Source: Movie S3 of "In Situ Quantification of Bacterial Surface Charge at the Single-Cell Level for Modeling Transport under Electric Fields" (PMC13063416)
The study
The authors track single cells of the round, non-flagellated bacterium Staphylococcus epidermidis in water between two electrodes, and use their motion to estimate each cell's effective surface charge, for models of water disinfection by electric fields.

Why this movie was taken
It belongs to the set recording cells with an electric field applied, for comparison with a field-off recording. The text places it with stationary-phase cells; the exact pH and field strength of this clip are not given. Cells are suspended in a microchannel between parallel carbon electrodes about 680 µm apart and filmed at the midplane. The field lies in the image plane, along the vertical (y) axis in the paper's plots. Imaging is label-free differential interference contrast (grey, single panel), typically one image every 200 ms for 10–30 s. Only cells near the focal plane were tracked. There is no printed clock or scale bar.

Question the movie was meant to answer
How, if at all, do individual cells move while the field is applied, and how similar are they to each other?

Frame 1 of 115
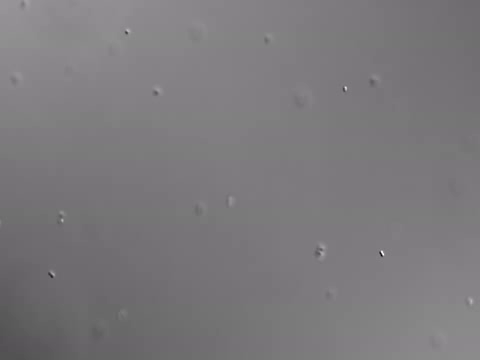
Staphylococcus epidermidis has no flagella and cannot swim, so each suspended coccus moves only as water and outside forces move it: Brownian kicks, slow settling, flow and, here, an electric field. Its thick Gram-positive wall is peptidoglycan threaded with teichoic acids. In staphylococci generally, their phosphates and the wall's carboxyl groups usually outweigh the positive D-alanine and amino groups near neutral pH, leaving a net negative surface screened by a cloud of counter-ions. A field along the electrode-to-electrode axis should therefore pull cells toward the anode until viscous drag balances the electric force, almost instantly at this size. Drift speed then reports effective charge, although electroosmotic flow along the channel walls can carry all cells together and add to or oppose it.

At this moment the cells are sparse and mostly well separated, so contact between neighbours should matter little. They lie at many depths: a few are crisp, while others are broad, faint blurs away from the focal plane. Some bodies are elongated or two-lobed, probably cocci still joined after division or small clusters, which would differ in drag and total charge from single cells. One frame cannot show drift, whether the field is already acting, or which cells are alive.

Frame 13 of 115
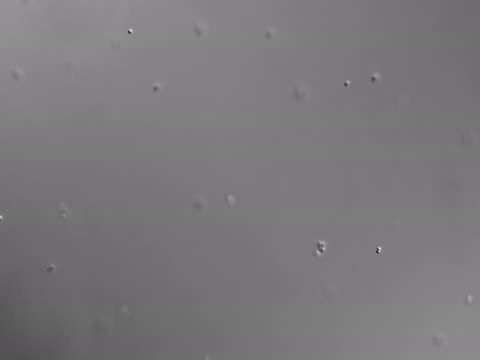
The cells are drifting together along the field axis while Brownian motion jostles each one. Nearly all the cocci I can follow, sharp or blurred, have moved toward the same electrode side, typically by about a body width, whereas their sideways shifts are similar in size to the scatter and go both ways. A net negative wall pulled toward the anode would produce this, but so would electroosmotic or residual flow. Electrode polarity isn't shown, so the direction cannot give the sign of the charge.

Advances range from barely any to roughly twice the typical one. That spread is about as large as the sideways scatter, so thermal kicks may explain it without real charge differences between cells.

The sharp two-lobed body in the lower right swings its long axis around, supporting the idea of joined cocci tumbling by rotational diffusion. The neighbouring cluster becomes crisper while other cells blur, so depth changes are mixed rather than uniform settling.

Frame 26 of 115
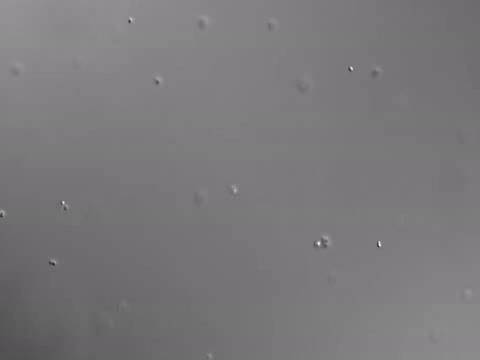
The cells keep drifting steadily toward the same electrode, with no sign of stopping or reversing. Nearly all take part, again advancing about a body width on average, as a sustained electric force balanced by drag, or a steady flow, would produce.

The spread is not purely random: cells in the upper third generally advance farther than those in the lower third, suggesting that flow or field strength varies across the channel. Near the upper right, a sharp cell moves about twice as far as its blurred neighbour. Depth-dependent flow, different surface charge or Brownian kicks could explain that, so speed cannot yet be read as charge alone.

The cluster turns until a lobe projects sideways from a compact, tetrad-like core, yet keeps pace with the nearby pair. This fits passive co-transport, but also electrophoresis, whose mobility depends little on size when the counter-ion layer is thin. On the left, blurred bodies sharpen into joined cocci as they change depth or orientation.

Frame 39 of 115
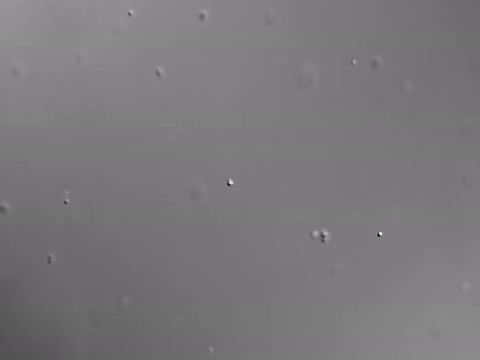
The cells keep drifting toward the same electrode at an unchanged pace, so the force and drag, or the carrying flow, remain in balance. Most advance by similar amounts at every height. The earlier lead of the upper cells has shrunk, and the sharp cell at the upper right no longer outpaces its blurred neighbour. That points to Brownian kicks for much of the earlier spread, rather than fixed charge differences or a strong gradient across the channel. One faint, out-of-focus body at the upper left barely advances; it may lie near a wall, where flow and drag differ, or carry less charge.

Joined cocci go on tumbling: the central and lower-right pairs shorten to compact dots as they probably turn end-on, while still drifting. The upper of the two bodies I called joined cocci on the left now probably needs correcting: its parts spread well beyond the spacing of touching lobes elsewhere, suggesting separate cells diffusing apart.

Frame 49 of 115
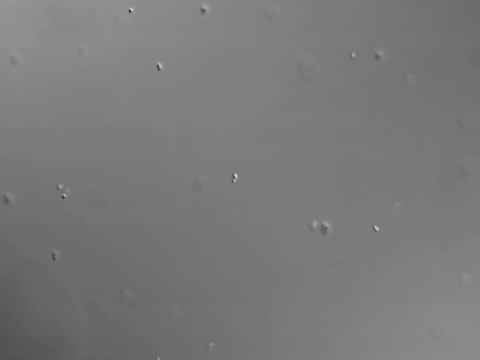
The drift continues toward the same electrode, about 40% faster than its earlier average, so the shared driving force or carrying flow has probably strengthened; a change in every cell's charge at once is less likely. The pattern of speeds also hints at depth. Out-of-focus cells advance on average about a quarter farther than sharp ones. Flow that varies with depth, for example electroosmosis along the channel walls with a return current inside, could do this without any charge difference. With so few cells this is tentative, and the earlier intervals did not show it consistently. The faint bodies at the upper left all advance now, so the earlier laggard was probably not a fixed low-charge or wall-bound cell.

The central and lower-right dots open back into two touching lobes, which supports the end-on tumbling reading; division would take far longer than this. On the left, the spreading group resolves into three separated bodies as one comes into focus. They still travel together, so they may be near neighbours in shared flow or loosely tethered by matrix. The larger cluster and its neighbour blur together, changing depth while staying close.

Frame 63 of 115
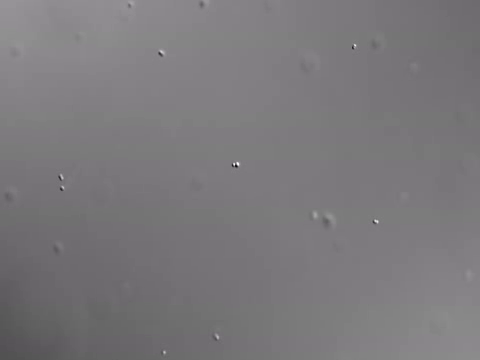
The cells are still carried toward the same electrode at about the same pace, so nothing suggests the driving force or flow has changed. My hint that out-of-focus cells drift faster does not hold up: over this interval they advance about as far as sharp ones on average, but range from almost nothing to well above typical. A simple link between focus and speed is therefore unlikely. Sharp cells also differ more than twofold, even between those high in the field. Brownian kicks probably explain much of this, with local flow or true charge differences still possible.

The central pair foreshortens, then reopens with its lobes nearly perpendicular to their earlier axis, so rotational diffusion evidently overwhelms any alignment by the field. On the left, one of the three neighbours fades from focus while the other two stay sharp and similarly spaced; it is probably drifting away in depth, which weakens the tether idea for that cell. The larger cluster and its companion also move slightly apart, suggesting they are not rigidly joined.

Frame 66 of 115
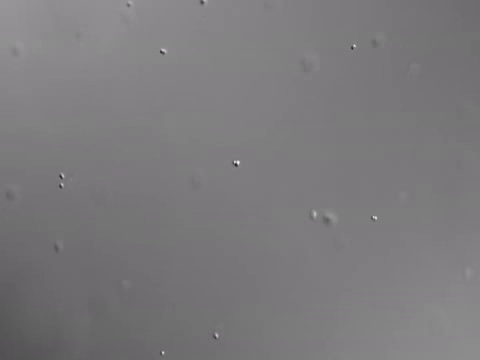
The cells are still drifting toward the same electrode, but over this much shorter interval Brownian motion nearly hides it. The average advance is only about a quarter of a body width, in line with the earlier pace, while the scatter between cells is about as large and sideways shifts are similar. Drift grows in proportion to time and diffusion only with its square root, so each cell needs a long track before its speed says much about its charge.

The sharp upper-right cell, an early leader, barely advances, whereas the lower-right pair moves two to three times the average. Such changes of rank favour thermal kicks over fixed charge differences. The two sharp neighbours on the left close slightly, which diffusion alone can explain and which does not require attraction or a tether.

The central pair's lobes draw closer in projection, with their shaded sides merging. It is probably tilting in depth, though a third coccus in the group cannot be excluded.

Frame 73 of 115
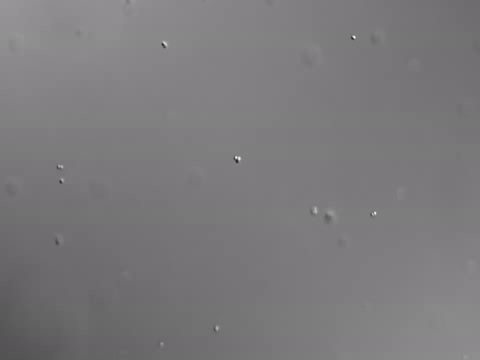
The cells keep drifting toward the same electrode, now averaging about a body width in this short interval, roughly half as fast again as their earlier average, with little net sideways motion. A rise shared by most cells points to stronger flow or driving force rather than to any one cell's charge, although so short an interval is noisy. Among sharp cells the advances spread about three times as widely as the sideways shifts, but only slightly more widely when blurred bodies are included. Brownian motion should scatter compact cells about equally in both directions, so this hints at real speed differences, though the sample is small. Fixed charge is not the obvious cause: the upper-right cell changes from laggard to leader, while the lower-right pair drops below average. That pair and its nearest neighbours all advance slowly while the cells near the bottom advance faster, so local flow may contribute.

The central group turns compact, then reopens as two bright lobes above a third, darker part, favouring at least three joined cocci over the pair I described. On the left, the two sharp neighbours separate again, arguing against a short, rigid tether, and the upper one now shows two lobes, so it is probably itself a pair turning.

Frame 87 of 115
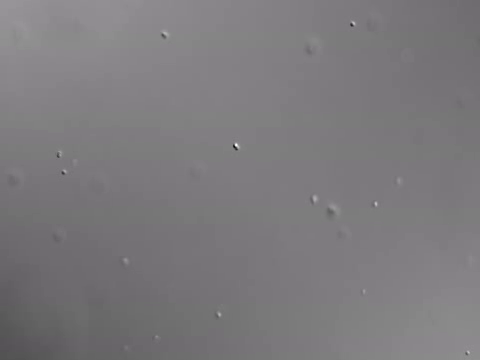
The cells are still carried toward the same electrode, advancing nearly two body widths on average, well above the opening pace, so the force or flow is not fading. Broad, out-of-focus bodies advance only about a tenth less than sharp ones, within their scatter, so the hint at frame 49 that blurred cells go faster is not repeated. The blurred neighbour of the upper-right cell moves as far as that leading sharp cell. Depth alone therefore still doesn't sort the cells, although flow near the walls could contribute.

The slow lower-right pair returns to roughly average and the cells near the bottom differ widely, weakening my suggestion at frame 73 of lasting local flow there. The larger cluster lags while its smaller companion advances about twice as far and pulls ahead, confirming that they aren't rigidly joined.

The central group shows three lobes, then compacts to two as it tumbles, consistent with one coccus passing behind another. On the left, the paired upper neighbour turns about a quarter-circle and gains distance from the lower one. A faint body reappears beside them, possibly the neighbour that faded earlier, wandering back in depth.

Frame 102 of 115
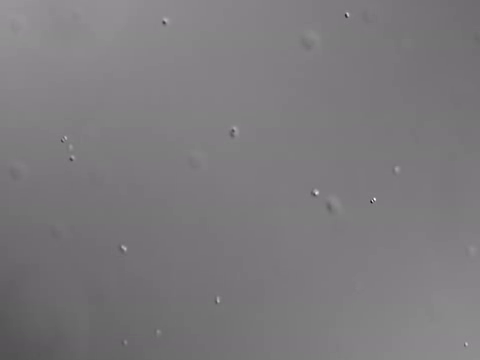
The cells keep moving toward the same electrode, averaging nearly two body widths with little net sideways motion, so drag still balances a sustained force, or the cells ride a sustained flow. Sharp cells now differ about fourfold. Those on the left and centre advance almost equally, while the lower-right pair and two nearest bodies lag again, as at frame 73. Slow local flow there becomes somewhat more plausible, although that group returned nearer to normal in between and chance isn't excluded. Blurred bodies trail sharp ones by about a quarter on average, favouring slower carriage at some depths, but still not a rule.

On the left, the three neighbours advance equally, yet the faint one moves sideways against the others and comes to lie between them. Shared drift plus diffusion explains this without a rigid link. The lower-right pair rotates from one bright spot into two touching lobes, while the central group elongates along the field and softens, probably tilting and leaving focus.

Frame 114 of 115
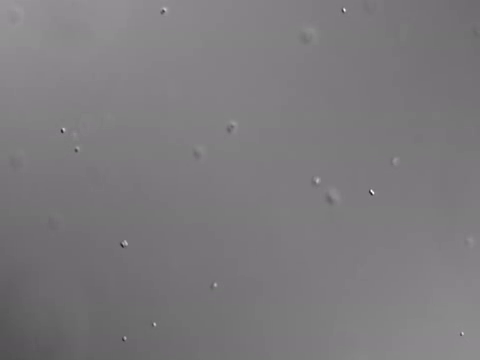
The cells end the clip still drifting toward the same electrode, averaging nearly two body widths, with no sign of stopping or reversing. That is almost twice the average advance over frames 1-13, an interval of the same length, so the shared drift has quickened since the start. Stronger flow or driving force would explain this more simply than a change in each cell's charge. Blurred bodies advance at least as far as sharp ones on average, so slower carriage at some depths fails as a rule. The lower-right pair and its nearest neighbours also return to about the average pace, so lasting slow flow there looks unlikely.

Sharp cells still differ about fourfold: one near the bottom leads while another not far from it advances less than half the average. Scatter along the field only modestly exceeds the sideways scatter, so Brownian kicks probably explain most of it.

The lower-right pair compacts, then reopens along a nearly perpendicular axis, so the field still imposes no lasting alignment. The central group blurs as it leaves focus, and the lower left neighbour slips sideways.

Overall, the cells share a directed motion, but separating electrophoresis from carrying flow, and so estimating charge, needs field-off or reversed-field tracks.

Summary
*Staphylococcus epidermidis* cannot swim, so its cocci move only as fields, flow and thermal kicks move them. In staphylococci generally, wall phosphates and carboxyl groups leave a net negative surface, so a field pulls the cell until drag balances the force. From the first comparison (frames 1–13) to frame 114, nearly all cells drifted toward the same electrode without stopping or reversing. The drift quickened: about one body width over frames 1–13, nearly two over frames 102–114. Cells followed throughout sped up by about a third after frame 39. The file repeats images and holds only 48 distinct ones, so the clip probably spans about 9–10 s at 200 ms each. With the scale bar of another field-on clip, cells advanced about 24 µm, or 2.6 µm/s. At that scale and timing sharp cells diffuse at about 0.4–0.5 µm²/s, as expected for micrometre-sized bodies in water.

Brownian motion jostled every cell and nearly hid the drift over the short interval of frames 63–66. Speed rankings kept changing. My suggestions of depth-dependent drift (frames 49 and 102) and lasting slow flow at lower right (frames 73 and 102) did not hold up. Joined cocci tumbled throughout, notably the central group (frames 39–87) and the lower-right pair (frames 26–114). Cells wandered through focus in both directions.

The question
Partly answered. Cells move together along the field axis, as frames 1, 39, 63, 87 and 114 show, with much smaller, mixed sideways shifts. In the paper's field-off clip the cells I could track showed no shared motion along this axis, only a slow sideways drift; in two other field-on clips they moved along it, in opposite directions. The directed motion is therefore probably tied to the field, but electrophoresis and field-driven flow are not separated.

The cells are fairly similar: sharp cells differed up to fourfold between nearby frames, but only about 1.6-fold over the whole clip. The final spread along the field (about 3 µm) is twice the sideways spread, yet no larger than the cells' own step-to-step jostling should build up. Thermal kicks could thus explain it all, while modest charge or flow differences remain possible. The shared quickening points to changing flow or force, not individual charge. Neither the sign nor size of charge follows without polarity and field strength.

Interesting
1. Many bodies are pairs or clusters, not single cocci. The three-coccus central group advanced slightly more than average and the larger cluster less, while the cluster's companion pulled ahead of it (frames 73–114). Size might matter, but Brownian scatter is too large to say. Incomplete wall splitting or matrix could join them. Joining is fairly certain, its cause unknown. Septum staining, mild sonication and autolysin mutants would test this, with mobility sorted by cell number.

2. Pairs and small groups reorient freely, reopening nearly perpendicular to earlier axes (frames 63 and 114). At this field, rotational diffusion probably outweighs any aligning torque. I am fairly confident; measuring orientation against field strength and frequency would test it.

3. On the left, neighbours travel together while the gap between the two sharp ones roughly doubles from frame 63 to frame 114. They may have recently come apart, be held by a loose matrix strand, or be near by chance. Confidence is low. Longer three-dimensional tracks, with and without DNase or dispersin B, would distinguish these.

